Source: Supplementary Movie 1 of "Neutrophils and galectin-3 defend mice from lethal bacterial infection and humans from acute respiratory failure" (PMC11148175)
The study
The authors infect mice through the trachea with the bacterium Pseudomonas aeruginosa, with or without a single low dose of lipopolysaccharide (LPS) three days earlier, and test how the earlier exposure affects lung immune cells, neutrophils in particular.

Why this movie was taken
It is the vehicle condition (PBS instead of LPS, then bacteria), the comparison for an LPS-pretreated movie. The lung of a live, anaesthetised, ventilated mouse was filmed about 3 h after infection by multiphoton intravital microscopy, in one optical plane. Purple is Texas Red dextran injected into the blood, marking the microcirculation. Red is Pacific Blue anti-Ly6G antibody, also injected into the blood, marking neutrophils. Green is eGFP-labelled P. aeruginosa. Colours are pseudocolours; the authors score overlap of the green and neutrophil signals as phagocytosis. Single panel; printed clock 0.0 to 21.5 s, about 30 frames per second; scale bar 20 µm.

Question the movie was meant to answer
In a lung that had no LPS beforehand, where are the neutrophils and bacteria, how do they behave, and do they come together?

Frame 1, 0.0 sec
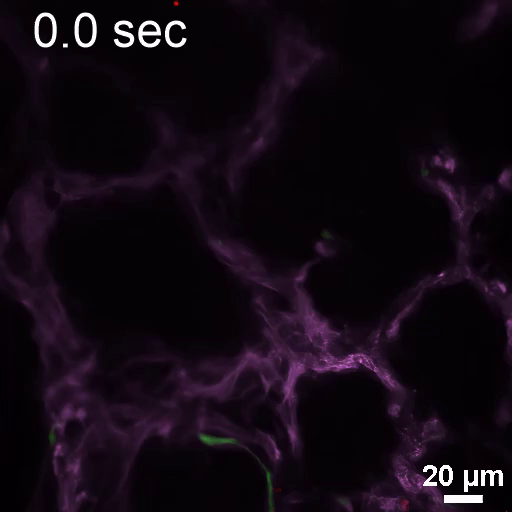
These are the alveoli of a living lung: air sacs, dark because air carries no label, separated by thin walls packed with capillaries, which the circulating dextran outlines. Blood and air lie about a micrometre apart here for gas exchange, so bacteria delivered by the airway land close to the blood's immune cells. Lung capillaries are narrower than a neutrophil, so in healthy lungs neutrophils squeeze through slowly and form a standing reserve. Bacterial products normally prompt epithelium and alveolar macrophages to release chemokines that hold neutrophils and draw them toward the air. The movie asks how far this has progressed 3 h after infection without LPS priming.

At this instant the walls are perfused and the sacs look open, with no obvious dextran flooding them. Bacterial eGFP sits at the air-facing edges: a curved band tens of micrometres long beside one alveolus, plus small patches on other walls. The band far exceeds one 1–3 µm rod, so it is probably many bacteria in the lining fluid, though a bacteria-loaded cell or autofluorescent fibre is possible. Ly6G signal is limited to a few specks, none clearly overlapping bacteria. Few neutrophils occupy this plane, although blood-injected antibody could miss cells that have already left the vessels.

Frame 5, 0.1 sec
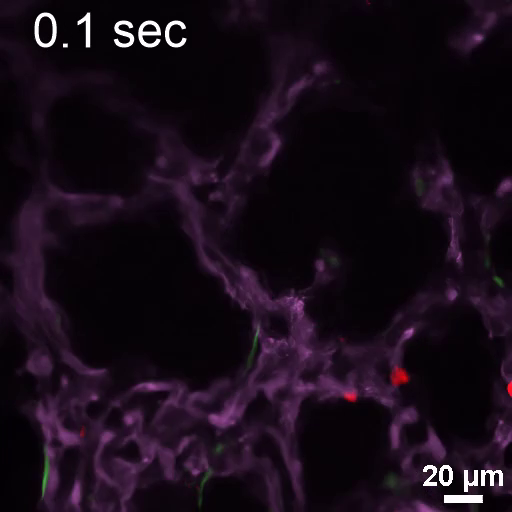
The lung is moving through the optical plane, probably driven by ventilation and heartbeat, so a slightly different depth of the same alveoli is now in view. Walls, bacteria and neutrophils all change together within about a tenth of a second, too fast for crawling or bacterial spread. The lower septum now shows its capillary net nearly face-on, as dextran-filled loops around unlabelled gaps.

Two Ly6G-positive bodies, one about 9 µm across and so neutrophil-sized, now sit in walls between neighbouring alveoli, with another at the field's edge. They were probably lodged just outside the earlier plane, although arrival with flowing blood cannot be excluded. The earlier impression of few neutrophils therefore reflected one thin slice.

The curved bacterial band has given way to thin strips along several alveolar surfaces, fitting a patchy surface film cut at different depths. No neutrophil clearly overlaps bacteria, so phagocytosis is not evident here.

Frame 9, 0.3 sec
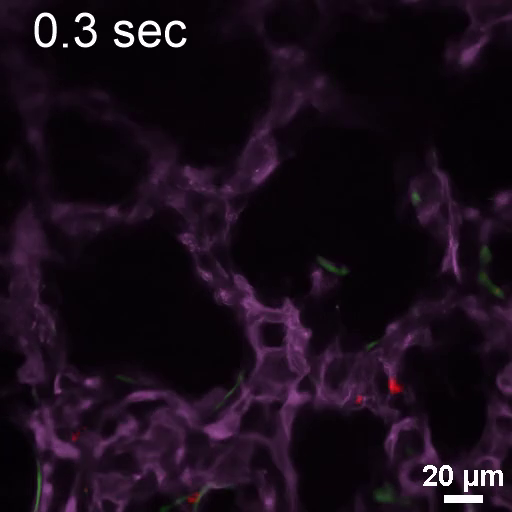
The two neutrophils in the septa beside the neighbouring alveoli are lodged rather than passing through. Both keep their places along the same walls for about 0.13 s while the tissue shifts around them by some 5–7 µm, whereas free-flowing cells in lung capillaries typically travel tens of micrometres in that time. That weakens the idea that they had just arrived with the blood. The smaller one shrinks to a speck, probably as the plane cuts its edge.

Ly6G and bacterial signals now meet in places. Mixed signal appears briefly on a strip along the large alveolus, then only eGFP remains there. At the lower septum, a Ly6G body about 7 by 4 µm lies against a bacterial strip. These could be neutrophils beside or holding bacteria, but the shared areas are thin and fleeting, so superimposition or autofluorescence remains possible and uptake is unproven.

At a free septal tip, a compact eGFP patch roughly 10 µm across becomes a curved strip, fitting a surface cluster, or possibly a bacteria-loaded macrophage, sliced differently.

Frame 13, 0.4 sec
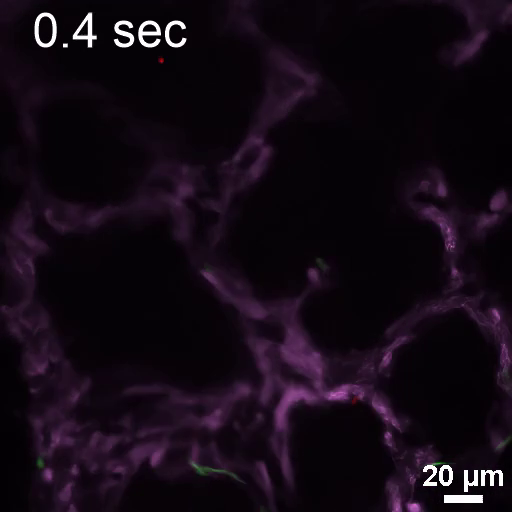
The alveolar walls slide through the optical plane again, probably with ventilation. The larger lodged neutrophil drops out of view in under 0.1 s without crossing neighbouring tissue, so the plane has probably left it rather than the cell crawling or washing away. A faint Ly6G speck now sits on the septum close to the smaller neutrophil's earlier place, which fits a cell still held there and grazed at its edge.

At the lower septum, Ly6G signal disappears while a thin, forked eGFP strip nearly 30 µm long lies along the wall. Their earlier contact therefore did not persist in this plane, and this gives no support for uptake, though a neutrophil just above or below could still touch the bacteria. Another eGFP patch stays beside the same septal tip as it moves, dimming and shortening, so it is attached material rather than a drifting bacterium. Because elastin fibres reinforce septal tips and autofluoresce, fibre remains a real alternative to bacterial clusters for these slender shapes.

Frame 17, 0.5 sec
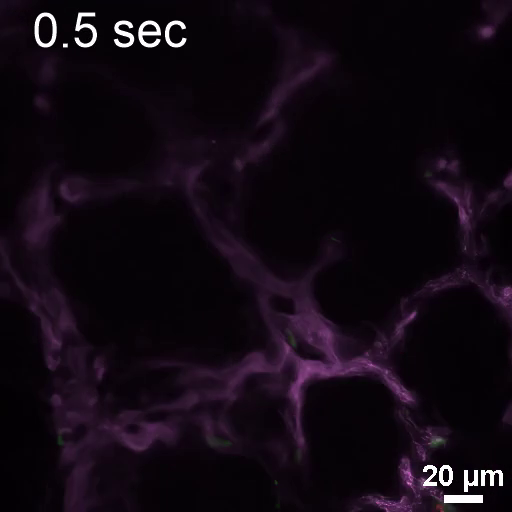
The alveolar walls, with whatever is attached to them, are carried about 13–16 µm in roughly 0.13 s, again fitting ventilation. The bacterial signal rides with the walls rather than swimming or drifting through the air. At the lower septum, the forked eGFP strip briefly broadens into a crescent and then shortens to about 12 µm. That width weakens the elastin-fibre explanation there and better fits a surface cluster or bacteria-loaded cell cut at changing depth.

A new eGFP patch, a few micrometres across, lies within a septal junction beside a dextran-free gap, and narrows along the gap's edge. Such gaps can hold tissue cells or a sliver of airspace, so this could be bacteria in a corner, bacteria inside a macrophage, or an autofluorescent cell.

The smaller neutrophil's Ly6G speck is gone, probably out of plane. Faint Ly6G signal adjoins eGFP only at the field's edge, so neutrophils and bacteria are neighbours there at most; uptake remains undemonstrated.

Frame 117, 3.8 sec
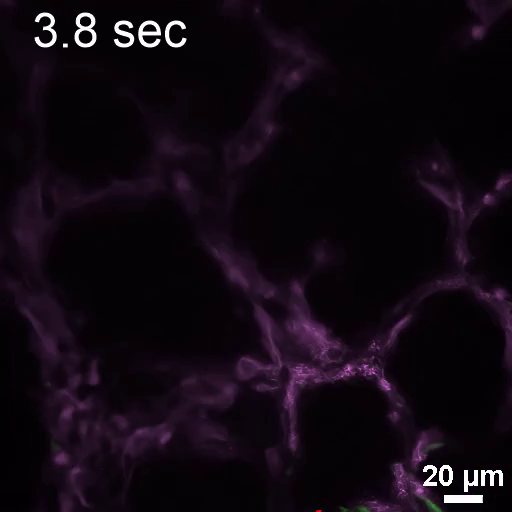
A neutrophil sits against presumed bacteria at the lower septum, breath after breath. Over six breaths of about 0.55 s each, a typical mouse ventilator rate, a Ly6G body in that septum enters the plane repeatedly beside the same eGFP strip. At 2.5 and 3.1 s it is neutrophil-sized and touches the strip, with mixed signal along the shared border. The contact that looked fleeting at 0.3 s is therefore a lasting neighbourhood. It could be a neutrophil binding or beginning to engulf bacteria, or a cell resting against a fibre or film; the thin shared border, which overlap in depth or video compression could produce, does not show bacteria inside it.

Other neutrophils also keep their posts without touching eGFP. The one between the neighbouring alveoli returns on every breath, and another appears repeatedly in the far lower septum, as expected for cells arrested in capillaries; slow crawling would be too small to detect in this time.

The eGFP patches at the septal tip and junction also recur, so they are attached or held inside cells. At 3.8 s the plane has moved off the large neutrophils, leaving eGFP strips near a faint Ly6G edge. The sacs stay dextran-free, giving no sign of gross leak.

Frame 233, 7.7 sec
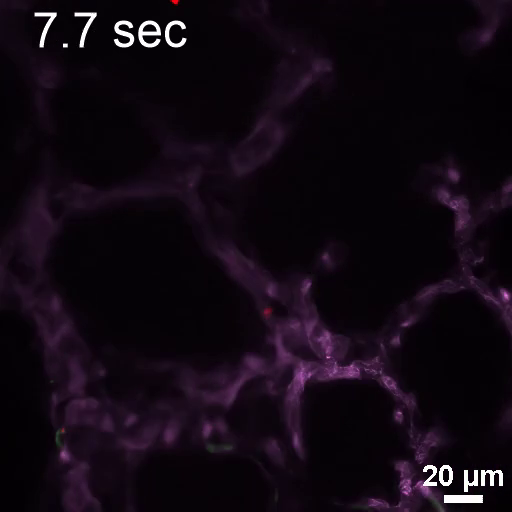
The neutrophil at the lower septum remains beside its eGFP strip through these seven breaths, making it the strongest candidate for neutrophil–bacteria contact so far. Mixed signal marks their border at 4.0, 4.7, 5.1 and 6.8 s, and at 6.3–6.4 s it covers tens of square micrometres over part of the cell. The broad overlap could be bacteria held on or inside the neutrophil, but a cell lying just above the strip would also look mixed in one plane. At 7.6 s two small mixed spots lie on the same strip, probably the grazed edge of this contact.

Other neutrophils stay apart. The cell between the neighbouring alveoli returns on every breath, including 7.4 s with a smaller one beside it, always away from eGFP. Its return to one address supports arrest in a capillary. A Ly6G speck now beside a dextran-free gap at the junction appears too briefly to distinguish a passing cell from a grazed edge.

In the far lower septum, a small curved eGFP patch carries Ly6G signal at its end at 7.7 s, a second possible contact. eGFP also recurs at the septal tip and lower alveolar surface, and the airspaces are still dextran-free.

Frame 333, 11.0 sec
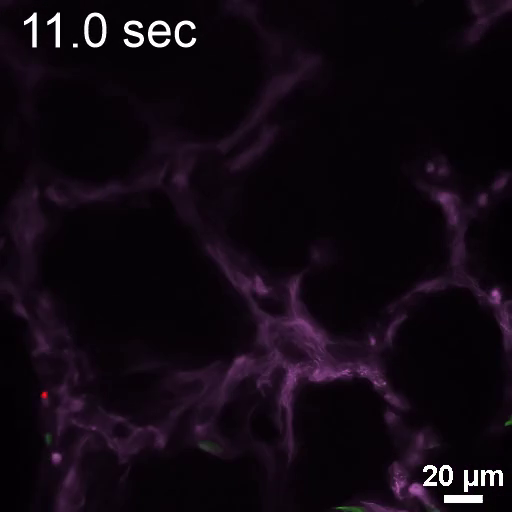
Over six breaths, the arrested neutrophils stayed where they were, and only some of them lie at bacteria. Each time the breath brings their depth into view, one reappears in the wall between neighbouring alveoli and another in the far lower septum. At about 10.7 s both are elongated, the first roughly 17 by 10 µm and the second about 15 by 6 µm, fitting neutrophils squeezed into capillaries, though motion could stretch them. They swell and shrink in place, so this is slicing rather than passage. Neither shows convincing eGFP.

The large neutrophil at the lower septum behaves differently. It returns against its eGFP strip, and at 8.0 s mixed signal covers much of the cell, again at 8.1 s as a spot on the strip. Small mixed spots also recur at one end of the strip along the large alveolus. Contacts that keep returning suggest lasting neighbours, perhaps neutrophils holding bacteria, but one plane cannot place eGFP inside a cell.

In the far lower septum, a Ly6G speck at 11.0 s lies over 20 µm from the eGFP patch, so the contact suspected at 7.7 s is not confirmed. eGFP caps the septal tip on each breath, and the airspaces remain dextran-free.

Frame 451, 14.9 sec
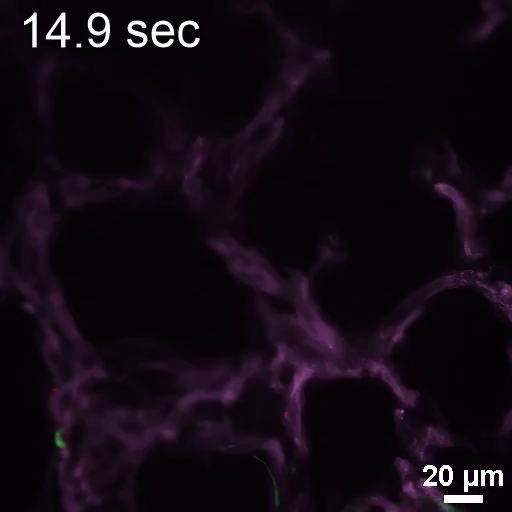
A neutrophil appears in the branched septum across the central airspace, where none had been seen during the first 19 breaths. Specks of Ly6G lie there at 11.3 s, then a body about 8 µm across at 13.7 s, and it recurs on later breaths. It may be a cell newly delivered by blood or crawling in, but the septum's outline has also altered slightly, so a small shift in depth could have uncovered a cell already there.

The other neutrophils hold their positions. The one between the neighbouring alveoli returns at 14.7 s, about 10 µm across and without eGFP, with slimmer Ly6G bodies beside it and in the far lower septum. The lower-septum neutrophil still adjoins its eGFP strip, with mixed signal at 12.9 s, so that contact has now lasted more than 12 s without proving uptake.

In the far septum, a compact eGFP patch lies about 25 µm from a faint Ly6G speck, nearly the same spacing as at 11.0 s; at a typical crawling speed near 10 µm per minute, four seconds cannot rule out chemotaxis. Along the lower alveolus, eGFP follows the wall as a hairline arc, either bacterial film seen edge-on or an autofluorescent fibre. The airspaces remain dextran-free.

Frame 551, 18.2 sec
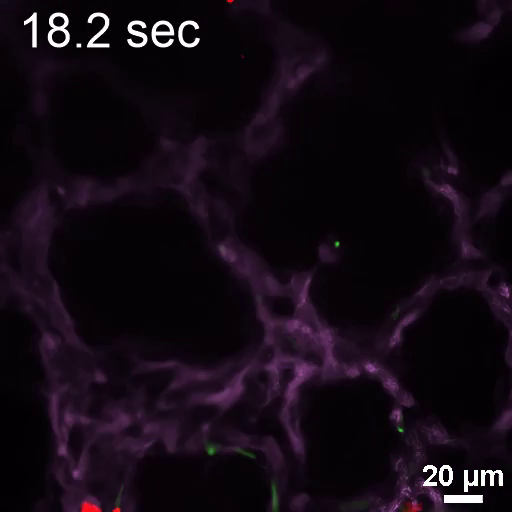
A second neutrophil now shows contact with eGFP. In the far lower septum, the cell seen on most earlier breaths carries a small eGFP patch at its margin at 15.7 s and mixed signal over one end at 16.3 s. No such patch was clear beside it before, so a bacterium may have been caught or carried there, or the plane may have reached a different part of the cell. The lower-septum neutrophil also still adjoins its strip, and at 17.8 s it stretches over about 15–20 µm beside it.

Not every neutrophil is involved. The cell between the neighbouring alveoli returns at 17.8–17.9 s, about 9–10 µm across and without eGFP. The neutrophil in the branched septum recurs at 16.1 and 17.2 s, 7–8 µm across, also clear of eGFP.

At about 18.0 s mixed spots lie at the end of the strip along the large alveolus and at the septal tip. Elastin rings cut across at septal tips appear as dots (PMC5974327) and could contribute eGFP-channel autofluorescence, but the eGFP structures here usually carry no Ly6G-channel signal, so broad autofluorescence alone explains the mixing poorly. At 18.2 s the tip holds an eGFP point about 3–4 µm wide, consistent with a few bacteria or a grazed cluster. The airspaces remain dextran-free.

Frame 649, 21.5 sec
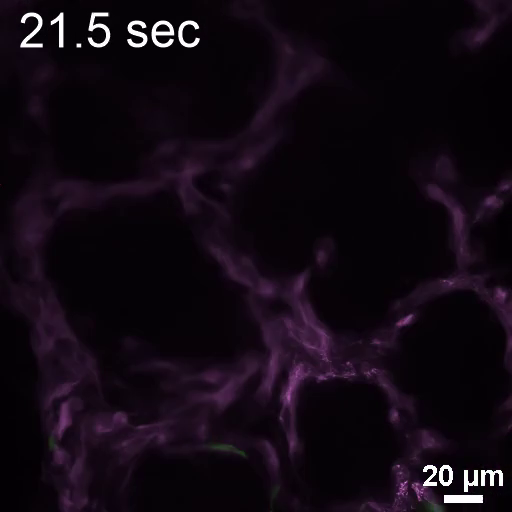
Over the last six breaths, neutrophils remained parked in the septa, some against presumed bacteria and some well away. The cell between the neighbouring alveoli was in view from 21.1 to 21.3 s, about 10 µm across and free of eGFP, as on every earlier breath. The neutrophil in the branched septum, about 8 µm across at 19.2 s, was cut twice in the final breath, at 21.0 and 21.4 s; the two cuts lie about 15 µm apart, matching how far the breathing lung moves, so this is one held cell.

Contact continued elsewhere. The lower-septum neutrophil overlapped its eGFP strip again at 19.5 s, and the far lower cell had an eGFP patch at its margin at 18.4 and 21.2 s, the same side as at 16.3 s. At 21.1 s an eGFP strip at the field's edge carried mixed signal along its length, then only eGFP. That strip has turned mixed on about a third of breaths, which fits a Ly6G-labelled cell beside it entering the plane.

At 21.5 s neutrophils are out of plane while an eGFP arc lines the lower alveolus. Without LPS priming, this slice shows arrested neutrophils, at least two touching presumed bacteria, with uptake unproven. Twenty-one seconds is too short to judge slow recruitment.

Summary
In these ventilated lungs, air sacs and capillary blood are separated by very thin walls, so bacteria on the air side lie micrometres from neutrophils in the vessels. From 0.0 to 21.5 s the dextran-filled walls swept through the optical plane about every 0.55 s with ventilation, 39 breaths in all and 13–16 µm within about 0.13 s, so cells and bacteria repeatedly appeared and vanished (0.0 versus 0.4 s).

Neutrophils came back to the same addresses. The one between two neighbouring alveoli returned on all 39 breaths, and those at the field's edge, in the lower septum and in the far lower septum on nearly all; they were lodged, probably in capillaries. The presumed bacteria also held their places on every breath, notably at the septal tip and lower septum. The lower-septum neutrophil lay within 1 µm of an eGFP strip on 27 of the 36 breaths that showed it well, with overlap strongest at 6.4 and 8.0 s. A second cell carried an eGFP patch at 15.7, 16.3, 18.4 and 21.2 s. A neutrophil in the branched septum was seen only from about 10.7 s, either arriving or uncovered by a slight depth shift. No gross dextran filled the airspaces.

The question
The movie answers partly. Neutrophils sit mainly in or at the alveolar walls, the eGFP mostly lines air-facing surfaces, and both stay attached while breathing moves them. They come together at some sites only: the lower-septum neutrophil touches eGFP persistently and a far lower one does so late, whereas the neutrophil between the neighbouring alveoli never came within 3 µm of eGFP and was usually about 20 µm away. Contact is well supported; uptake is not, because one plane cannot place bacteria inside a cell. No lodged cell visibly crawled toward bacteria, but 21 s is too short to judge migration, and one field cannot give the LPS effect. The LPS companion follows a neutrophil and bacteria for nearly two minutes.

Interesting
First, several neutrophils resisted dozens of breaths and blood flow without visible displacement. This could be ordinary margination, since stationary neutrophils are also seen in uninfected mouse lungs (PMC8089477), or infection-induced adhesion. I am confident of arrest, unsure of cause. Filming uninfected lungs for 20–30 minutes, gated to breathing, with and without integrin blockade, would help separate these.

Second, much eGFP forms smooth, hairline arcs along walls (14.9 s), longer and dimmer than the compact, mostly 2–5 µm eGFP bodies of the companion movie. These could be bacterial film seen edge-on or autofluorescent elastin, whose alveolar-mouth rings appear as dots at septal tips when cut across (PMC5974327). The arcs usually carry no Ly6G signal, so dual-channel autofluorescence alone explains the mixed spots poorly; but a neutrophil resting on a fibre would still be scored as phagocytosis. My confidence is moderate that some eGFP-channel signal is not bacteria. Mice given unlabelled bacteria, spectral imaging and z-stacks would test it.

Third, the airspaces stayed dark to dextran about 3 h after infection, suggesting the barrier was not grossly leaky here. Confidence is moderate, because thin or dilute leak could be missed and dextran size matters. Measuring lavage dextran or albumin over several hours, in several fields, would test whether leakage follows neutrophil emigration.

